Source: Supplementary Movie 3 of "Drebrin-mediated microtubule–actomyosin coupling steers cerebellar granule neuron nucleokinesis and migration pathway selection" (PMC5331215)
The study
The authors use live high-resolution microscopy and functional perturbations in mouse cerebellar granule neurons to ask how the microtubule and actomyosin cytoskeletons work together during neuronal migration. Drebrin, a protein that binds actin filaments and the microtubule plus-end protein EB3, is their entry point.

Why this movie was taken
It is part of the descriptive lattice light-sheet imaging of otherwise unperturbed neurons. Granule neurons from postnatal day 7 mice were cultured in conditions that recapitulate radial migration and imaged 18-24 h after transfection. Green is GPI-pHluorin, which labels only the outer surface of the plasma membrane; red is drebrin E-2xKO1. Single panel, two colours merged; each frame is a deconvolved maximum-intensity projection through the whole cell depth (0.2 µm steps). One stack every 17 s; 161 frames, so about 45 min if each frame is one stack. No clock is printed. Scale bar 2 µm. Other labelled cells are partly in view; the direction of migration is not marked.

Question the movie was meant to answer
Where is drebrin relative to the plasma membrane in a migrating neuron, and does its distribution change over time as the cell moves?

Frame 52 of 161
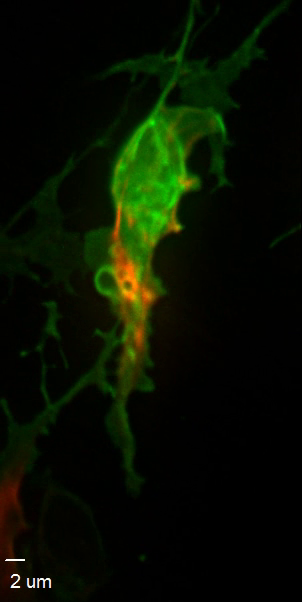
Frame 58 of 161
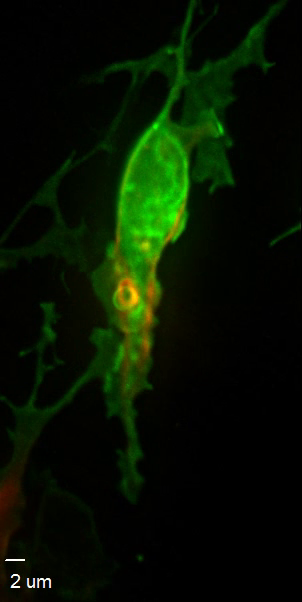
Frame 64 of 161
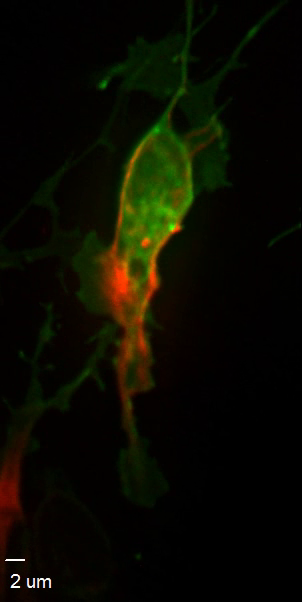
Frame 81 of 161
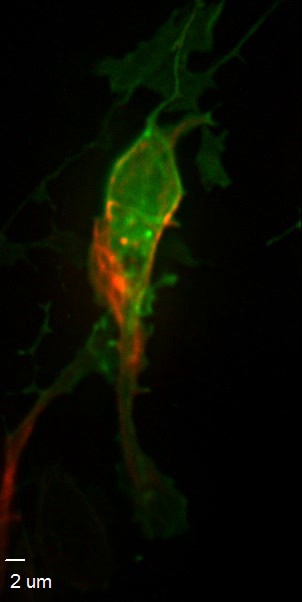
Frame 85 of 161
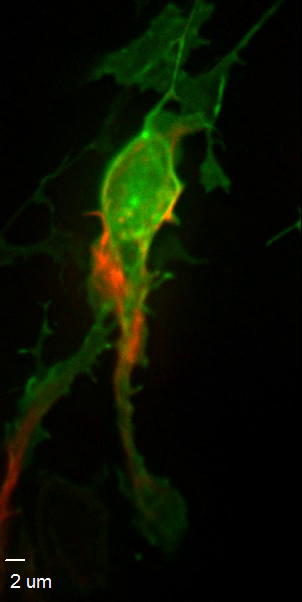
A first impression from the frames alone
The 2 µm 'vacuole' might be a hole through the process (or span its full thickness) rather than an ordinary macropinosome. Seen: two membrane rings sit side by side in frame 51. A small drebrin-rimmed hole appears by 52, and an open ring about 2 µm wide with membrane and drebrin on its rim by 60. The rim then loses most of its drebrin. A dark round area persists ahead of the presumed nucleus in most sampled frames to about 129-130, travels with the soma, and ends up at the base of the side flap. In a maximum projection, membrane above or below a closed vacuole should still add signal, yet the interior is nearly as dark as background at frames 60-69. The area lasts around 20 min, and no clear progressive shrinkage precedes its loss. Known: macropinosomes usually acidify and shrink. Inference: a lamella may have folded and fused around a gap, making a temporary fenestra, or the vacuole may be nearly as thick as the process. It fades from view as the flap retracts, so closure or re-fusion with the surface is possible.

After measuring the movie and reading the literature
A large, long-lived vacuole in a migrating neuron
In one migrating neuron, a ruffle on its side appears to fold into a 2 µm dark compartment that stays ahead of the cell body for over 20 minutes; the pixels favour a vacuole over a hole through the cell, but sealing was not tested.

Untested first. The movie has no z-planes, fluid marker or acid step, so whether this compartment is sealed cannot be settled. It is one event in one cell; none of four other drebrin movies showed another in sampled frames, and none has the same label pair.

What happens. From about frame 36 the lamella beside this granule neuron's proximal leading process repeatedly throws up curling loops of membrane, most of which vanish. The loop of frames 51-57 meets a drebrin-rich ring inside the process, and by 59-62 a round compartment with a membrane and drebrin rim is left. Both rim signals then fall relative to their surroundings, although green recovers after frame 120 and the drebrin rim never exceeds its surroundings by this ratio. The dark disc keeps a diameter near 2 µm to about frame 129, is still visible at 133-136, and is small and angular by 138-140: over 20 minutes, longer than first reported.

Is it a hole? The argument was an interior almost as dark as background. It is not. For frames 60-69 green inside averages 61 against a background of 1 and thin lamella of 42, and it exceeds the lamella in 36 of 36 printed rows. Genuine gaps beside the process read 4-16 in green. As a hole inside a bright cell collects haze, I fitted the haze outside and predicted an empty hole: observed green was higher in 11 of 11 frames, by modest amounts. Red did not separate the two: it was higher in 8 and lower in 3. Drebrin spots lie inside the disc in 6 of about 71 well-fitted frames, but near its centre in only three, 81, 82 and 86. They imply cytoplasm above or below the disc then, and say nothing about 60-69.

Best reading. A macropinosome-like vacuole, perhaps nearly as thick as the process, formed by ruffle collision. That sequence is documented in macrophages by lattice light-sheet imaging, and cerebellar growth cones make large vesicles by macropinocytosis. An unsealed one-sided pit remains possible; a through-hole is unlikely.

Place in print. Figure 2a shows the ring at 17:00 without comment; Figure 3, the text passages and both supplements searched do not mention it. What is left as new is the place, a briefly drebrin-rich rim and the long residence ahead of the soma, from a single event in a cell overexpressing tagged drebrin. I score it low: ordinary in kind.

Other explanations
1. Deep cup or pit open on one face, never sealed (about 10%). For: dim but non-zero interior, long life, no shrinkage, late recovery of the green rim ratio. Against: early rim fading; travels with the soma. Not excluded.
2. Temporary through-hole (fenestra) (about 6%). For: starts from a folded lamella, persistent, non-shrinking, ends near the flap base; red intensities fit an empty hole. Against: green interior above real gaps (8 of 8) and above the haze estimate (11 of 11); drebrin spots near the centre in 3 frames.
3. A second, pre-existing unlabelled organelle mistaken for the same object after the weak fits at 88-91 or 106-108 (about 3%). Against: position is continuous.
4. Display or projection artefact (about 1%). Against: coherent over some 75 frames.
The 'spans nearly the full thickness' half of the first reader's idea is compatible with the favoured reading: a maximum projection would then show only upper and lower surface membrane, which matches an interior near lamella brightness. It was not measured.

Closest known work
Nearest opened: PMC8355319 (passages), lattice light-sheet imaging of macrophages: macropinosomes mostly form by collision of adjacent ruffles, some by a ruffle rolling and fusing back with the plasma membrane; with PI3K inhibited, spherical shapes failed to seal and collapsed back. Same: formation sequence. Differs: macrophages, PI3K rather than drebrin.
PMC10565356 (passages): Netrin-1 induces macropinocytosis and large dextran-positive vesicles in growth cones of cerebellar external granule layer neurons. Same: neuron class and process. Differs: induced, at the growth cone.
PMC9877351 (passages): review; Nav1, which can crosslink microtubules and actin, promotes macropinocytosis at growth-cone ruffles.
PMC3062553 (abstract only): clathrin-type endocytosis just proximal to the soma in migrating neurons. PMC12472004 (abstract only): drebrin restricts dynamin-mediated endocytosis in virus entry.
Left as new: the place (proximal leading process of a migrating granule neuron), a drebrin-rich rim at formation and the roughly 20 min residence, from one event. The search 'drebrin macropinocytosis' returned no such case.

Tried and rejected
Interior versus background as proof of a hole: rejected, the interior never reaches background. Red-channel haze test: does not discriminate, observed below predicted in 3 of 11 frames. Darkest-pixel tracking drifted around frames 103-110, so sizes come from a disc-template fit. Rim/outer ratio as a test of acidification: inconclusive, it cannot separate acidification from membrane removal, and green recovers after frame 120. Rim ratio as a test of a drebrin coat: no excess over the surroundings, 0.87 at 60-62.

